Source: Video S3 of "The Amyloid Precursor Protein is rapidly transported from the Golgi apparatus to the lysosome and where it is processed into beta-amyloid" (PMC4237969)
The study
The authors tag the amyloid precursor protein (APP) with photoactivatable GFP, switch the tag on with a laser in the Golgi of living cells, and follow where the protein goes and how long its signal lasts.

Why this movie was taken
It is the drug-treated counterpart of an untreated movie. An SN56 cell (cholinergic cell line) was given 100 µM chloroquine, which raises lysosomal pH, 30 min before imaging. Blue: GalT-CFP, Golgi. Red: LAMP1-mRFP, lysosomes. Green: photoactivated βAPP-paGFP (last 112 amino acids of APP, paGFP on the cytoplasmic tail); paGFP is only weakly fluorescent before activation. Cutting by γ-secretase would free the tail and its tag into the cytoplasm. Single merged confocal view; yellow circles on the opening image mark the photoactivation sites. For about 15 min, 405 nm irradiation alternates with imaging (labelled on screen); then imaging alone, about every 30 s. The printed clock ends near 1 h 3 min. Scale bar 3 µm.

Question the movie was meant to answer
With chloroquine present, where is the green signal found over time, and does its amount change during and after photoactivation?

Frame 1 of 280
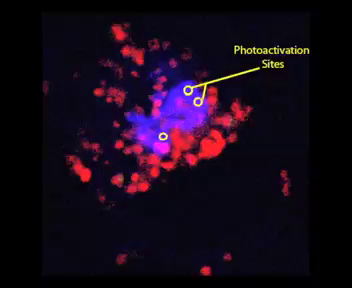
The secretory and degradative arms of an SN56 cell lie side by side here, with APP about to be followed between them. APP passes through the Golgi, where GalT-CFP marks the resident cisternae. From there it can go to the plasma membrane and be endocytosed, or be sorted to endosomes and LAMP1-positive lysosomes. In other work, secretases cut it along these routes: once the ectodomain is shed, γ-secretase cuts within the membrane and releases the cytoplasmic tail, which here would carry paGFP away. Lysosomal hydrolases, which need acid, degrade what remains. Chloroquine, a weak base, accumulates in lysosomes and raises their pH, so the experiment asks whether APP still arrives and whether its tag then persists or is lost.

The cell has had about 30 min of drug and activation has not begun. The Golgi is a compact, lobed mass carrying all three target sites, and βAPP-paGFP is essentially dark apart from a possible faint tint in a few lysosomes. LAMP1 compartments crowd the Golgi, with others scattered toward the periphery. One is very large, perhaps swollen by chloroquine or a cluster. Where LAMP1 overlaps GalT, lysosomes probably lie against the Golgi, though newly made LAMP1 in transit could contribute.

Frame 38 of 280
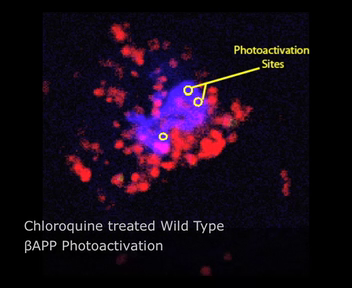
The cell has not visibly changed: every LAMP1 compartment and Golgi lobe keeps its exact position and outline, and βAPP-paGFP is still dark at the three target sites. Living lysosomes normally jostle within seconds, so this is almost certainly the opening image held under its title, and the stillness says nothing about whether chloroquine slows lysosome movement.

The image does firm up the baseline. A weak βAPP-paGFP-channel tint sits on the edge of a lysosome beyond the lower Golgi lobe and on another beside the upper lobe, while the Golgi shows none. Before activation, this could be the dim fluorescence of unactivated paGFP already accumulated in lysosomes, or autofluorescence from undegraded lysosomal material; one image cannot separate them. Later lysosomal signal must rise above this background to count as APP delivered from the Golgi.

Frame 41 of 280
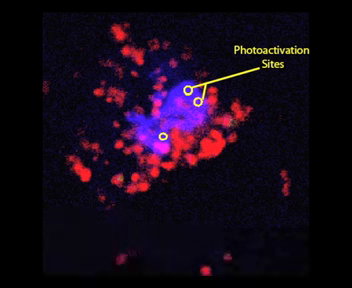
The cell is still at its pre-activation baseline: the Golgi and every LAMP1 compartment hold the same positions and shapes, and βAPP-paGFP has not appeared at the three target sites. The same still image is evidently being held, so no biological time can be read from this interval.

A few LAMP1 compartments far from the Golgi look brighter only because the title's dark backing has faded; they have not gained LAMP1. Well separated from the perinuclear cluster, they probably lie in the thin cell periphery or a process, or belong to a neighbouring cell, but the cell's edge is unlabelled, so this cannot be settled. If they belong to this cell, they are distant destinations where Golgi-derived APP would arrive later than in the lysosomes pressed against the Golgi. The weak βAPP-paGFP-channel tint on the two nearer lysosomes is unchanged, so the earlier baseline stands.

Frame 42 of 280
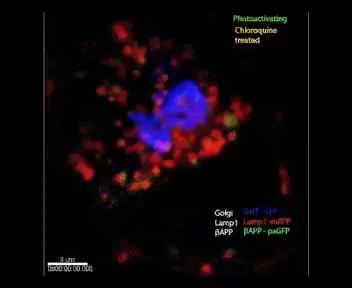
The recorded time course opens here, at clock zero with photoactivation under way, but the Golgi does not yet visibly hold activated APP. GalT-CFP marks the same lobes, with no βAPP-paGFP signal above background at the former target sites. The LAMP1 compartments also keep their arrangement, so this is essentially the same moment as the opening image.

βAPP-paGFP-channel signal is clearer in the two lysosomes noted before, beside the upper Golgi lobe and beyond the lower one, and fainter in several others, including one or two far from the Golgi. Delivery from the Golgi is an unlikely source, because the Golgi is dark and no time has elapsed. The abrupt gain more likely reflects a change in display contrast. The lysosomes therefore start with uneven background, probably autofluorescent undegraded material or dim unactivated paGFP retained there. Chloroquine could favour either by slowing hydrolysis, though an untreated cell would be needed to show that.

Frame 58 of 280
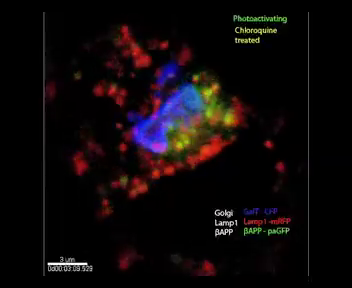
Activated APP now occupies both the Golgi and the lysosomes pressed against it. Within about 23 s, βAPP-paGFP appears in LAMP1 compartments along the upper lobe's outer flank and in the notch between the lobes, about 1-1.5 µm from the nearest target sites, while the Golgi itself has barely brightened. That order argues against passage through the Golgi for this first signal; the 405 nm light probably reached APP that had already left it. The upper lobe then fills gradually while the lower lobe lags, and Golgi-side lysosomes keep gaining to 3 min, so export may contribute from here on.

At 2 min 46 s a strongly APP-positive, LAMP1-poor body appears beyond the upper lobe, beside the lysosome that carried background signal before activation. By 3 min 10 s a single body there holds APP and LAMP1 together. An endosome docking or fusing with that lysosome would explain this, but images 23 s apart do not resolve it.

Most distant lysosomes gain little, and the large neighbouring LAMP1 compartment stays nearly free of APP, so filling is local and uneven. LAMP1 compartments shift and regroup, so chloroquine has not immobilised them. The Golgi's changed outline at 3 min may reflect remodelling or a focal shift.

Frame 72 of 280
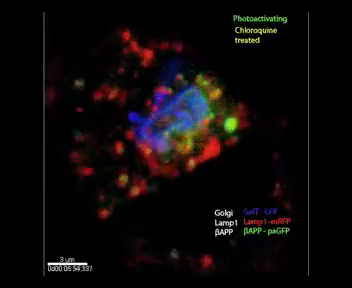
APP now spreads through the Golgi while the bright body beyond the upper lobe holds what it gained and adds a little more. That body keeps a steady APP signal from about 3.5 to 5 min, then brightens by roughly a fifth by 5.5 min without clearly enlarging; it stays about 1 µm across. A tinted lysosome lay here before activation, but the signal is now about three times stronger and outweighs its LAMP1, so most of it is probably APP added since. It may be a late endosome or lysosome swollen by chloroquine and fed by incoming carriers or fusion. Retention over these few minutes would fit slow degradation, but no fusion is resolved.

In the Golgi, APP relative to GalT more than doubles in the lower lobe and rises less in the upper, as repeated activation adds to the pool and cisternal membranes probably mix it. The Golgi-side lysosomes as a group keep their APP without further gain, so entry and loss may already be roughly balanced there.

The separate Golgi arm and lower lobe lose GalT signal late, while lysosomes also change appearance. A shift in focal plane explains this better than Golgi breakdown.

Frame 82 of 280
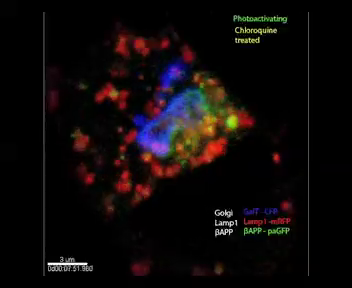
The Golgi continues to hold activated APP while APP-bearing lysosomes become more prominent along its concave side. Lysosomes at the upper lobe's edge first appear as a streak, then as a cluster joining those in the notch, and by 7 min 52 s they form a nearly continuous patch of overlapping LAMP1 and APP. Continued delivery from the Golgi with slow degradation would explain this, although lysosomes moving in and ongoing photoactivation could also contribute. APP also lines this Golgi edge where GalT is weak, possibly in trans-Golgi exit membranes or carriers, which are not resolved.

The bright compartment beyond the upper lobe reaches its strongest APP signal at about 7.5 min and dims slightly by 7 min 52 s, so it is no longer accumulating steadily. The lower Golgi lobe and separate arm regain GalT within about 23 s, which confirms that their dimming was a focal shift rather than breakdown.

The large LAMP1 compartment and most distant lysosomes still gain little APP, so accumulation remains local. Cell-wide APP signal is rising only slowly now, as if supply and loss were approaching balance, and there is no strong diffuse tag.

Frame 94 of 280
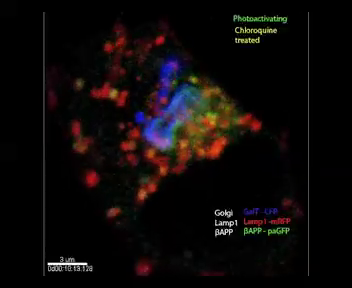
The Golgi-side lysosome population now holds most of the visible APP, spread over many compartments rather than one dominant body. Between the upper lobe and the tapering cell edge, LAMP1 and βAPP-paGFP merge into a broader mottled field, while the Golgi keeps a dimmer APP pool, including the narrow band along its concave edge. Continued Golgi export probably feeds this field, though rearranging lysosomes and ongoing activation also contribute.

The bright compartment beyond the upper lobe shrinks and dims from about 8.5 min and is indistinct by 9 min 50 s. It may have left the focal plane, divided or merged with neighbours; local degradation or bleaching is possible too. Its persistence therefore no longer supports impaired degradation, although APP still remains in the surrounding lysosomes.

The smooth dark region beside the cluster is probably the nucleus. It shows no clear APP signal, so no substantial pool of freed, diffusing tail is evident.

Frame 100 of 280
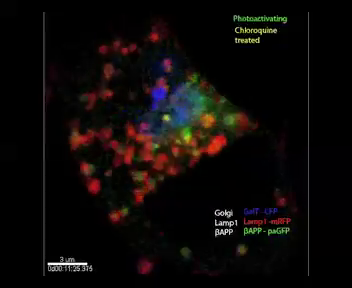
The Golgi-side lysosomes keep their APP without clear gain for most of this interval, and the Golgi holds its dimmer pool. A small APP-bearing spot, present from about 10.6 min within the lower Golgi lobe, is probably a lysosome or carrier lying above or below the cisternae.

By 11 min 25 s, within about 25 s, the lower lobe and separate arm lose most GalT while lysosomes take on a new arrangement across the whole cell. So simultaneous a change, with the nuclear edge in place, points to another focal shift rather than Golgi dispersal or mass lysosome movement.

This new plane shows APP in discrete bodies, including an APP-rich one in the notch and another toward the tapering edge. Two APP-bearing compartments across the nucleus are also clearer, one faintly visible before, so they are not evidence of fresh long-range delivery. Many lysosomes beyond the lower lobe remain APP-poor, and the nucleus stays dark: APP remains mainly membrane-associated and unevenly distributed.

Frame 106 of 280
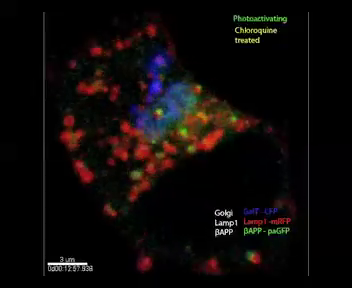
Loss of activated APP now slightly outpaces supply: after about 13 min the cell's total βAPP-paGFP signal has slipped by roughly a tenth although activation continues and LAMP1 signal holds. Less APP may be reaching the target sites as the Golgi pool is used up, while export, degradation and bleaching continue; changing focus limits the comparison. The lower lobe and separate arm regain GalT by 12 min 23 s, confirming that their earlier dimming was not Golgi breakdown.

The APP-rich spot within the lower lobe persists and gains a visible LAMP1-positive edge, which favours a lysosome or late endosome lying against the cisternae. The notch compartment also remains APP-rich. Toward the tapering edge, larger round bodies give way to a finer mixture of APP and LAMP1, through rearrangement or optical sectioning.

Across the nucleus, the APP-channel bodies fade, then a brighter one appears; it is pale in the other channels too, so autofluorescent lysosomal content is as likely as APP.

A faint haze between organelles has roughly doubled since activation began but stops at the dark nucleus. Small APP carriers, other membranes or out-of-focus lysosomes fit better than freed tail, which should be small enough to enter the nucleus.

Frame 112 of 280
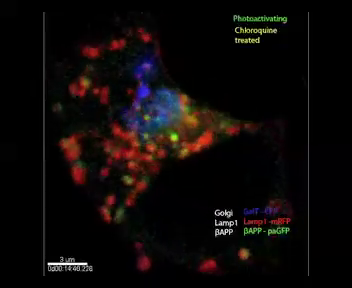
The cell's activated APP keeps edging down as photoactivation nears its end, even while one compartment beside the Golgi gains. The notch compartment, already APP-rich, brightens by about a third from 13.5 min and becomes a compact body with little LAMP1, perhaps a late endosome fed by Golgi carriers or fusion; focus may add to the gain. Around it the Golgi keeps its dimmer pool and the finer APP-LAMP1 mixture thins, so the total falls by nearly a tenth. The APP spot in the lower lobe persists to 14 min, then shrinks and dims, probably by leaving the focal plane, though local loss is possible.

Farther away, APP-channel signal becomes clearer in the lysosome cluster beyond the Golgi arm and in a LAMP1-poor body near the cell margin. Slow wider delivery could explain this, but these bodies are pale in several channels, unlike the notch body, so autofluorescence remains possible.

The cell edge beside the Golgi draws inward by about 2 µm and becomes concave, and the Golgi shifts about 1 µm while the lower peripheral lysosomes move less. Local contraction is therefore likelier than stage drift alone. The nucleus stays dark.

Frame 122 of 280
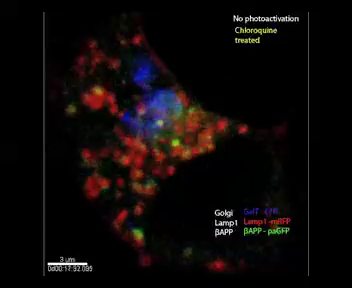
Photoactivation stops between 15 min 14 s and 15 min 48 s, so the cell no longer receives newly activated APP and must redistribute, retain or lose what it has. The tag does not collapse, but the total falls by about 15% between 14 min 40 s and 17.5 min. The APP-rich notch compartment persists, dimming modestly, and Golgi APP drops by roughly a quarter relative to GalT. The lysosomes toward the tapering edge also shift toward more LAMP1 and less APP. Export without resupply, degradation or bleaching could explain these declines, and changing focus may add to them.

Against this trend, the body near the cell margin brightens sharply by 15 min 14 s, overlaps LAMP1, and then moves along the margin. It lies well away from the Golgi and is pale in several channels, so a lysosome full of undegraded material coming into focus is as likely as APP delivery.

The earlier spot in the lower Golgi lobe fades by 15 min 48 s, and another, also pale, appears elsewhere in the lobe by about 17 min. Lysosomes remain mobile: clusters beyond the Golgi arm draw into a chain toward the Golgi. The nucleus remains dark, giving no sign of abundant freed tail.

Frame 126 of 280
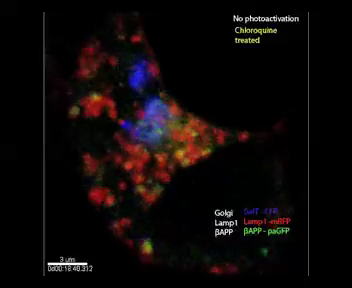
With no new APP being activated, the tag is still held beside the Golgi more than three minutes on, though its total keeps slipping. The notch compartment remains the strongest store and sits against a row of LAMP1 compartments at 18 min 6 s. At 18 min 40 s its compact, LAMP1-poor signal is replaced by dimmer bodies where APP and LAMP1 coincide. A late endosome touching or fusing with lysosomes would explain this, but so would a small focus change, and one image cannot separate them.

The body near the cell margin keeps its signal and goes on overlapping LAMP1 as it moves farther along the margin. It resembles a lysosome rather than a separate carrier, but its pallor across channels leaves open how much of its signal is APP.

The Golgi keeps its APP pool without further clear loss relative to GalT. The spot in its lower lobe dims but remains visible. A LAMP1-poor spot beyond the nucleus appears only at the end, too briefly to count as delivery. The nucleus stays dark. APP therefore persists in membranes, as slowed lysosomal processing predicts, though one treated cell cannot show that chloroquine is the reason.

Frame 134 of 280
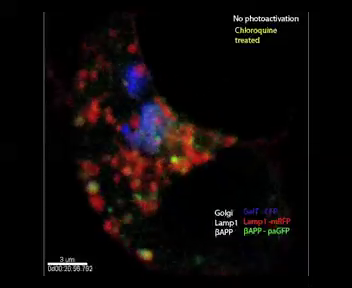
The notch compartment keeps one of the strongest APP signals while the lysosomes around it slowly lose theirs. Its compact, LAMP1-poor body is bright again from 19 min 14 s and persists to 20 min 56 s, so it had stayed a distinct compartment rather than merging its content with LAMP1 neighbours; contact or focus is enough to explain its brief dimming. Toward the tapering edge, the APP-LAMP1 mixture becomes more LAMP1-dominated and patchy, so retention there is incomplete; local degradation, onward traffic or focus could each contribute. The cell's total signal falls by about a tenth.

The Golgi holds its remaining pool: βAPP-paGFP relative to GalT-CFP is almost unchanged over these two minutes. With no resupply, this suggests that APP now leaves slowly. The APP-positive spot in the lower lobe also persists.

The body near the cell margin still carries APP-channel signal and LAMP1. Another along that margin brightens from about 19 min, but both are pale in several channels, as the tinted lysosomes were before activation, so autofluorescence remains possible. The nucleus stays dark.

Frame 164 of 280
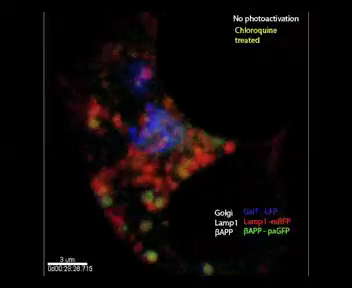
The notch compartment, the strongest APP store near the Golgi, now loses its lead. From about 22 min it appears as two or three APP-rich bodies; by 25.5 min they are dimmer, and by 29.5 min LAMP1 dominates there and well over half of the APP signal is gone. Slow degradation, mixing with APP-poor lysosomes, bleaching or focus could explain this, so retention under chloroquine is not complete. The Golgi also gives up about a third of its APP relative to GalT, and lysosomes toward the tapering edge keep thinning. The cell's total falls by more than a quarter. Within the lower Golgi lobe the former spot gives way to a broader LAMP1-containing patch enclosed by GalT.

The signal left is weighted toward round bodies farther away. Two beside the nucleus, capped by LAMP1, are clearly separate from about 24 min; one was already there at about 20 min, so they become distinct rather than form. They, the outer-margin body and one beyond the nucleus are pale across channels, so swollen lysosomes with autofluorescent content could account for them without any APP reaching them.

The outer margin and its lysosomes move inward while the tapering tip barely shifts, suggesting continued contraction. The nucleus stays dark.

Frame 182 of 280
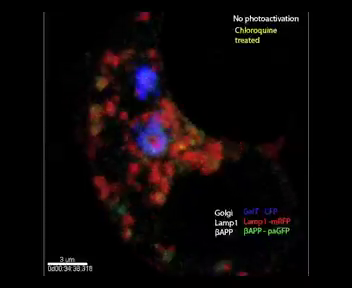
The Golgi still holds roughly half the APP it had at the end of activation, relative to GalT, almost 20 min after photoactivation stopped, while the lysosomes beside it continue to lose theirs. From 29.5 to 34 min the cell changes slowly. The βAPP-paGFP tint on the Golgi side facing the tapering edge thins until GalT-CFP dominates, as expected from export without resupply plus some bleaching. The round bodies beside the nucleus dim modestly, while the one at the cell margin keeps its signal, so loss is uneven and gradual.

By 34 min 38 s the separate GalT body brightens, distant round bodies vanish or change together, and the LAMP1 patch already enclosed by the lower Golgi becomes the centre of a sharp GalT ring. Such simultaneous change points to a new focal plane rather than sudden Golgi remodelling or degradation, although the earlier patch shows that GalT really does surround LAMP1 there. This plane shows modest APP overlapping LAMP1 beside the Golgi and along the outer margin, so the relative shift to distant bodies was probably partly plane-dependent. The nucleus stays dark, giving no sign of abundant freed tail.

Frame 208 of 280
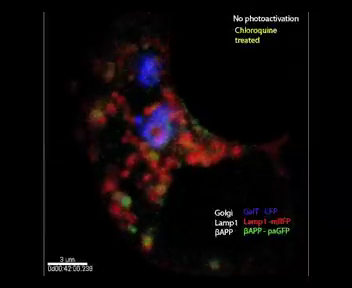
About 26 min after photoactivation ended, the Golgi and the lysosomes beside it are still losing activated APP. Relative to GalT, APP in the Golgi ring falls by about a third over this interval. One APP-positive body at the ring's lower edge is distinct from about 36 min and persists. The APP-LAMP1 spot on the Golgi's tapering side fades by about 38 min, leaving mostly LAMP1 there; degradation, onward traffic, bleaching or focus could explain this loss.

Along the concave cell edge, APP resolves into a row of small, LAMP1-poor puncta, as LAMP1 compartments rearrange beside it. These are probably carriers, early endosomes or plasma-membrane patches, suggesting that not all APP goes to lysosomes.

On the outer margin, two bodies regain their signal as the cell settles in the new plane. The one with APP-channel signal and LAMP1 is back by about 36 min where it lay before the focal change; the other, nearer the Golgi, is strong and LAMP1-poor from about 38 min, close to where one was seen at 34 min. Their return is therefore more likely focus than fresh delivery, and both remain pale across channels, so how much of the signal is APP is uncertain. The nucleus stays dark.

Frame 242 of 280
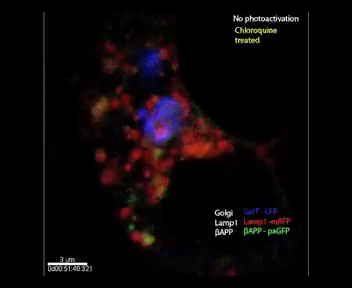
About 36 min after photoactivation ended, the lysosomes toward the tapering edge, which held most of the APP during activation, are nearly back to their pre-activation signal. So even with chloroquine present most of their tag has been lost or moved on, though bleaching contributes. The Golgi ring keeps a faint APP tint, now well under half its level at the end of activation. The small LAMP1-poor puncta along the concave cell edge thin out from about 45 min and are nearly gone by 49 min. If they were carriers, early endosomes or surface patches, their APP has probably moved on or been degraded, although bleaching would hit such dim structures hardest.

What remains is in a few separate bodies that no longer behave alike. The LAMP1-poor body near the outer margin fades gradually from about 46 min. The body farther along that margin dims near 45 min, then recovers and ends brighter, against a LAMP1 compartment; contact or partial fusion could explain the pairing, and focus the recovery. A small LAMP1-free punctum between them stays visible. The body below the Golgi keeps its signal with only slight dimming. The margin bodies' pallor across channels means they are weak evidence for retained APP. The nucleus stays dark.

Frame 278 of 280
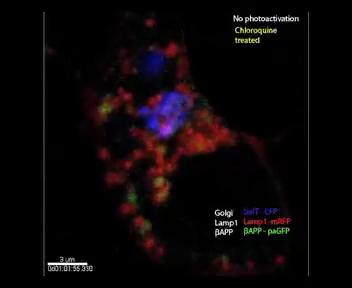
The cell ends this sequence, almost 47 min after photoactivation stopped, with a small APP-channel remnant in a few compartments, while the lysosomes toward the tapering edge stay close to their pre-activation level. The bright body farther along the outer margin holds its signal to about 55 min, then loses most of it within about a minute, as dimmer signal remains beside LAMP1. So abrupt a drop fits movement out of focus or a rapid exchange of content better than gradual degradation.

Elsewhere signal lasts: the LAMP1-poor body nearer the Golgi on that margin becomes clear again from about 54 min and then holds, so its earlier fading was not final loss, and two round bodies with LAMP1 persist beside the nucleus. The body below the Golgi dims gradually to roughly two thirds. These survivors are pale across channels, so retained APP and autofluorescent lysosomal content cannot be separated.

The Golgi keeps its GalT ring while its APP tint fades further, and the concave cell edge relaxes outward by about 1 µm, carrying the Golgi with it. The nucleus stays dark, so no large pool of freed tail appears. Slow, uneven loss fits slowed lysosomal processing, but bleaching and focus prevent a rate estimate.

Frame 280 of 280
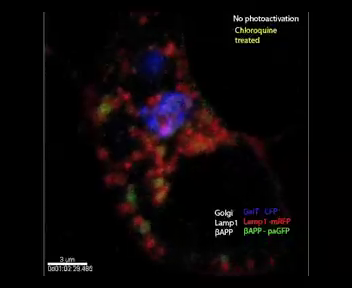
The cell changes little over the last 34 s: about 47 min after photoactivation ended, APP-channel signal remains in the same few compartments. The LAMP1-poor body along the outer margin, its neighbour beside LAMP1, the two round bodies by the nucleus and the compartment below the Golgi all keep their signal, so none is being lost quickly. The Golgi keeps its GalT ring with only a faint APP tint, and the nucleus stays dark, with no sign of abundant freed tail.

Two peripheral LAMP1 compartments, beyond the separate Golgi arm and at the far cell margin, each shift by roughly 0.5 µm, so some lysosomes still move after about 90 min of chloroquine.

Overall, APP builds up in the Golgi and beside it for about 6 min, levels off, and starts to fall before activation ends. The Golgi then empties gradually, and the lysosomes beside it return almost to their starting signal by about 50 min. What stays bright lies mostly in scattered bodies that resemble the tinted lysosomes seen before activation, so they are weak evidence for stored APP. Slowed lysosomal processing fits the gradual decline, but shifting focus, bleaching and this pre-existing signal leave the cause unproven.

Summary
APP leaves the Golgi for the cell surface, endosomes or lysosomes, and a direct Golgi-to-lysosome route through the adaptor AP-3 is known in SN56 cells (PMC5077117). This cell began with little βAPP-paGFP signal apart from background in some lysosomes. Within 23 s of activation, LAMP1 compartments beside the Golgi lit up, before the Golgi itself, so some APP was probably activated outside it; the Golgi filled over the next minutes. Total signal rose to about 6 min, stayed level to about 12 min, and was already falling when activation ended (15 min 14 s to 15 min 48 s). Most distant lysosomes gained little. Afterwards APP relative to GalT fell in the Golgi by roughly half in 20 min and by about three quarters by 1 h 2 min. Lysosomes toward the tapering edge declined steadily and were almost back to their starting signal by about 50 min. A notch compartment with little LAMP1 held APP until about 25 min. Late signal lay in scattered bodies, many resembling the background lysosomes. The nucleus stayed dark. Slowed lysosomal processing is a plausible cause: chloroquine could impair hydrolases and also γ-secretase, which prefers acid pH (PMC5077117).

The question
The movie answers this partly. APP is in the Golgi and adjacent LAMP1 compartments during activation (frames 44–112), then declines in both, leaving a few bodies (frames 164–280). The amount rises early, plateaus, and falls gradually from about 12 min; about half of the end-of-activation signal above background is gone 13 min later, and less than a fifth remains at the end. A faint haze outside the nucleus rises with activation, but no abundant freed tail is evident.

In the untreated companion movie, the same measure in Golgi-side lysosomes falls to about a third within some 6 min of the end of activation, against about 18 min here, and total signal ends near 3% against about 17% here. That fits slower clearance with chloroquine, from one cell each. In the companion movie with a γ-secretase inhibitor, signal drops by only about a third over the same chase, so bleaching alone probably does not explain the loss here, if imaging was comparable. GFP is also quenched at low pH (PMC11864615), so raising lysosomal pH could brighten tag taken into the lumen without preserving more of it. Focal shifts and a single plane prevent a true rate.

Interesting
1. *Neighbouring lysosomes differ in APP content.* The large LAMP1 compartment beside the Golgi stayed APP-poor while others nearby filled (frames 58–82). Some lysosomes may receive Golgi carriers preferentially, or retain hydrolytic activity. I am fairly sure of the difference, not the cause. Volumetric imaging with a ratiometric pH probe and a cathepsin-activity probe could separate these.

2. *Two kinds of APP-channel body.* The body beyond the upper lobe (frames 56–84) and the notch body (frames 100–146) have little signal in the GalT channel and appear or brighten during activation, so they probably hold activated APP, perhaps as late endosomes not yet merged with LAMP1 neighbours. The round and outer-margin bodies (frames 130–280) are pale across channels, like lysosomes tinted before activation, and may be largely autofluorescent. I am fairly confident of the difference. Cells without paGFP and Rab5, Rab7 and LC3 markers would test it.

3. *GalT encloses LAMP1.* A LAMP1 patch lies inside the lower Golgi from about 28 min and becomes the centre of a sharp GalT ring after a focal shift (frames 158–280). A lysosome may be nested in the Golgi, or chloroquine may be remodelling it; confidence is low to moderate. Z-stacks with cis- and trans-Golgi markers, with and without drug, would decide.

